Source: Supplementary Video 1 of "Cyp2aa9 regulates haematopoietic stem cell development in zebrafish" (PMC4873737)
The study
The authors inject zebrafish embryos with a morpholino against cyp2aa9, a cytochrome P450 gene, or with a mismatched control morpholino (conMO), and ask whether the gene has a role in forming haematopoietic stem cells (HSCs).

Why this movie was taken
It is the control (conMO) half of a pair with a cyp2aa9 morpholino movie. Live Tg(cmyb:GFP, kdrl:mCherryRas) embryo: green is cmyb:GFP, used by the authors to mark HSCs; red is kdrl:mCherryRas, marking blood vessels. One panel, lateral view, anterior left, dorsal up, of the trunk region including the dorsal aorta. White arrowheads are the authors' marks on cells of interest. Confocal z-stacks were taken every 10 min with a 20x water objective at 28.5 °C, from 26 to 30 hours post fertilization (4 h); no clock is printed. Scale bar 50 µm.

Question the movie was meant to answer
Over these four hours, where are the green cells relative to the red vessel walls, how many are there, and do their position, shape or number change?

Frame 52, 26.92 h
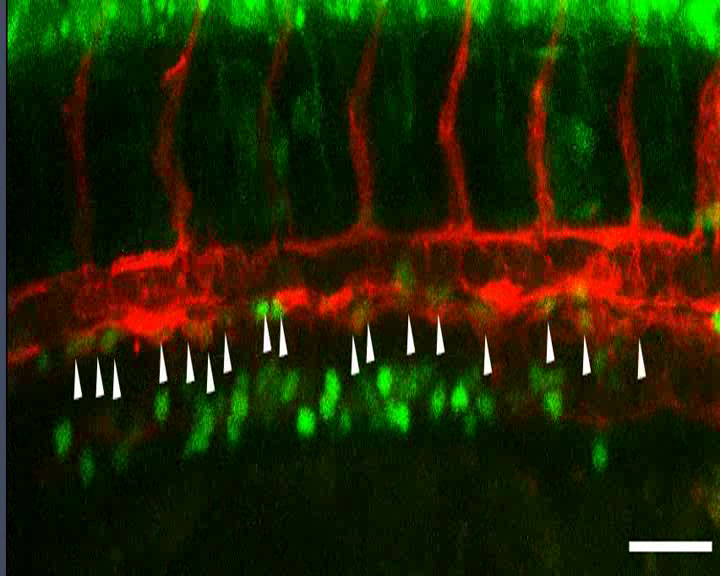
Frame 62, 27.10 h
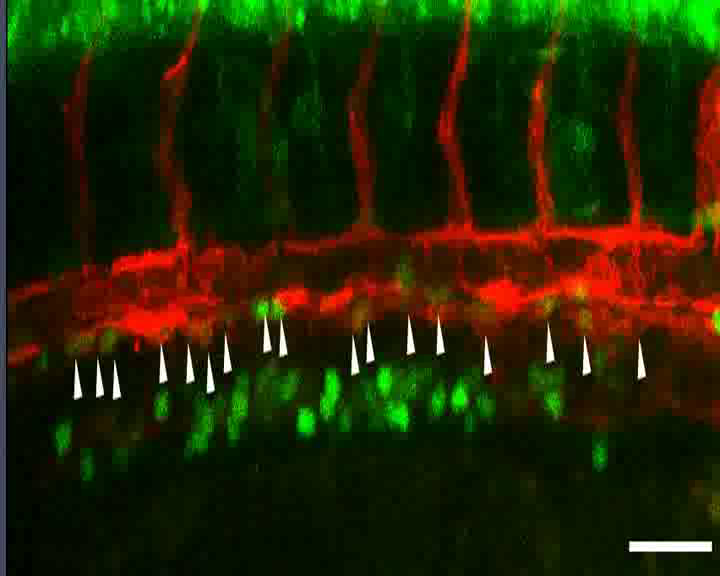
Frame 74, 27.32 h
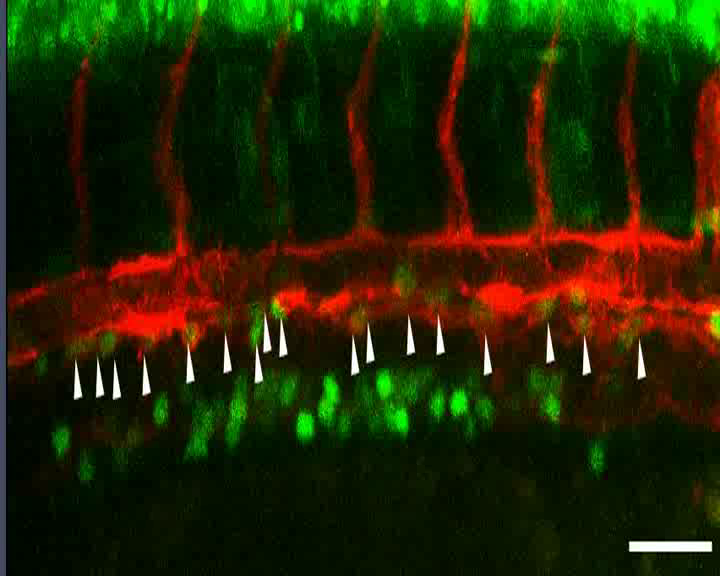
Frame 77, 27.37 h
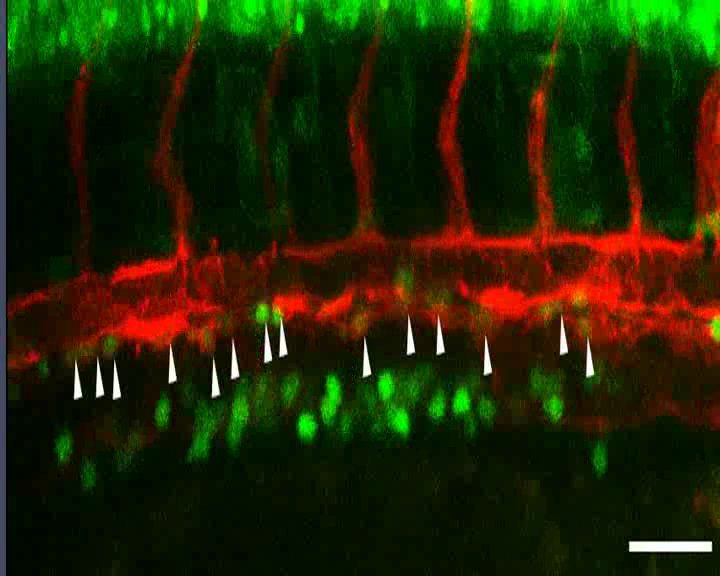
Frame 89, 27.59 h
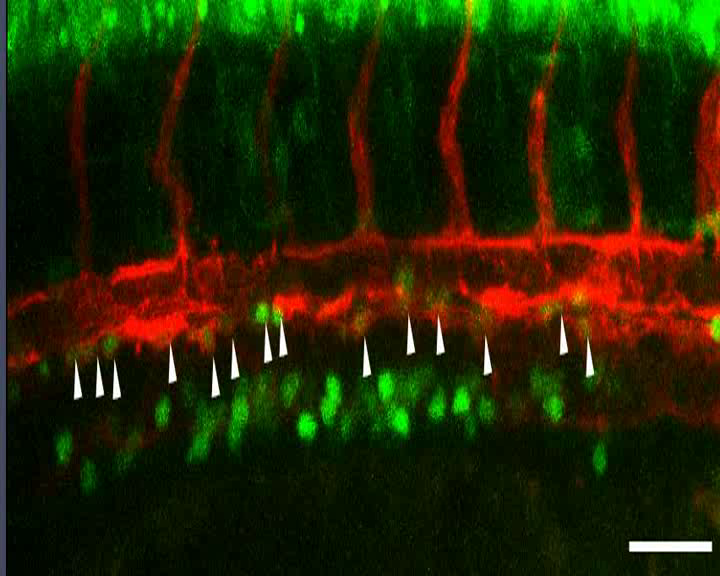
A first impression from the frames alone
A floor cell extends below the aorta twice and returns both times. Seen: the compact GFP cell becomes a slim profile about 30 µm long reaching below the floor. It stays extended across several distinct stacks to about 28.5 h and is back beside its partner at 28.72 h. It extends again near 28.95-29.08 h, looks almost separate at 29.17-29.53 h, and is back along the floor from 29.62 h to the end. Known: in zebrafish, cells leave the aortic floor into the space beneath. Inference: reversible attempts by a still-tethered cell, so a dim boundary in a single stack is not proof of exit. The tether itself is not resolved.

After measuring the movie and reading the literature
Cell dips below aorta, returns; movie order doubtful
In one control zebrafish embryo, one green cell at the floor of the main artery stretches about 20 µm downward and comes back, perhaps twice, but the published movie shows some image stacks in an order that the surrounding tissue contradicts, so its fast in-and-out flips cannot be trusted.

This concerns one cell in one embryo. Three tests the claim needs cannot be done here: depth, a membrane tether, and wall origin. Red in the cell is not distinguishable from its surroundings.

The question is whether a green cell at the floor of the aorta reaches down twice and returns both times. The file holds about 19 stacks, each repeated for roughly a dozen frames. As published, the cell is long at frames 40-51, compact at 52-64, long at 65-76, compact at 77-89 and long again from 90. The first reader merged this into one extension.

I asked in what order the surrounding tissue, excluding this cell, changes most smoothly. The published order of these four stacks fails. The best path exchanges the stacks at frames 50 and 88, whereas the morphant movie returns its own order. The exchange beats the published order in 37 of 45 tiles and in every bootstrap, and ranks first of 24 by tissue displacement. The exact correct order is less certain: by tile appearance, full reversal scores slightly higher, and orders giving one uninterrupted reach win under 5% of bootstraps, although they win in 8 of 9 larger regions. A single compact interlude is therefore still possible, and the raw files are needed.

What does not depend on this is the longer course. In six compact stacks the lower end lies 5-7 µm below its partner's centre. In six long stacks it lies 19-26 µm below while the upper end stays near the floor. The cell shortens at frame 150 and is beside its partner at 163.

The second dip is weaker. At 175 a dim green column, already visible at 138-163, overlaps the cell. At 188-200 the cell is a compact oval about 12 µm below its partner, and by 213 it is back. The displayed order of stacks 163-200 is supported in 92% of bootstraps, but a mix-up with the dim neighbour cannot be excluded.

The source paper shows and counts only 26 and 30 hpf, when the pair is compact, so the disputed stacks do not affect its counts. Published imaging describes large sub-aortic extensions hours before exit and a final membrane foot (PMC6105311). The first reach fits that. What is left is a return without release, seen in one cell, with its cause untested. The practical lesson: do not use this movie for short-interval kinetics near 26.7-27.6 h.

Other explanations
1. Focus change or specimen shift instead of wrong order. For: no z-data, uneven vertical drift. Against: many tiles and their relative displacements agree, and the companion movie needs no change. About 7%.

2. Full reversal of the four stacks, leaving one true compact interlude and so a fast extra return. For: best mean in the tile test and in one of nine regions. Against: wide-region best path and tile displacement. About 30%.

3. A second cell accounts for the second dip. For: a dim green profile lies under the pair from 138 and overlaps at 175; a dim third cell sits behind the pair at 200-224, where the authors add an arrowhead. Against: the oval at 188-200 is bright like the anterior cell. About 30%.

4. A migratory cmyb:GFP cell lying against the floor, not in it. For: no resolved red rim; authors do not arrow it in frames 1-38. Against: it starts beside its partner in the floor gap and its upper end stays there. About 35%.

5. Ordinary membrane extension before release, with no failed exit. For: published. Against: the whole oval lies low at 188-200. About 45%; compatible with the best explanation.

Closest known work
Nearest: PMC6105311 (Lancino 2018), opened at passages. Same: live zebrafish emergence with 'large membrane extensions' in the sub-aortic space hours before exit, amoeboid-like shape change while attached, and a membrane foot before release. Differs: membrane reporters, 48 hpf in the main videos against 26-30 hpf; the passages read do not describe a dip and full return. What is left as new is only that return, in one cell.
PMC11136496 (Torcq 2024), opened at passages: two emergence types; possible 'abortive emergences' inferred from morphology after interference with ArhGEF11 splicing; no control time-lapse retraction in the passages read.
PMC8085226, opened at passages: aortic mechanics, no matching report. Other hits seen as abstracts only.

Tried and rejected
Unregistered stack correlations were confounded by vertical drift. A first test of the morphant movie gave large apparent swap gains; this vanished with a wider shift search. Intensity jumps at 61, 73 and 85, 12 frames apart, look like codec refreshes. Arrowhead order is not decisive and its own best order is not the exchange. The tile bootstrap rejected my earlier certainty about the exact exchange. Red signal as proof of endothelial identity: undecided.

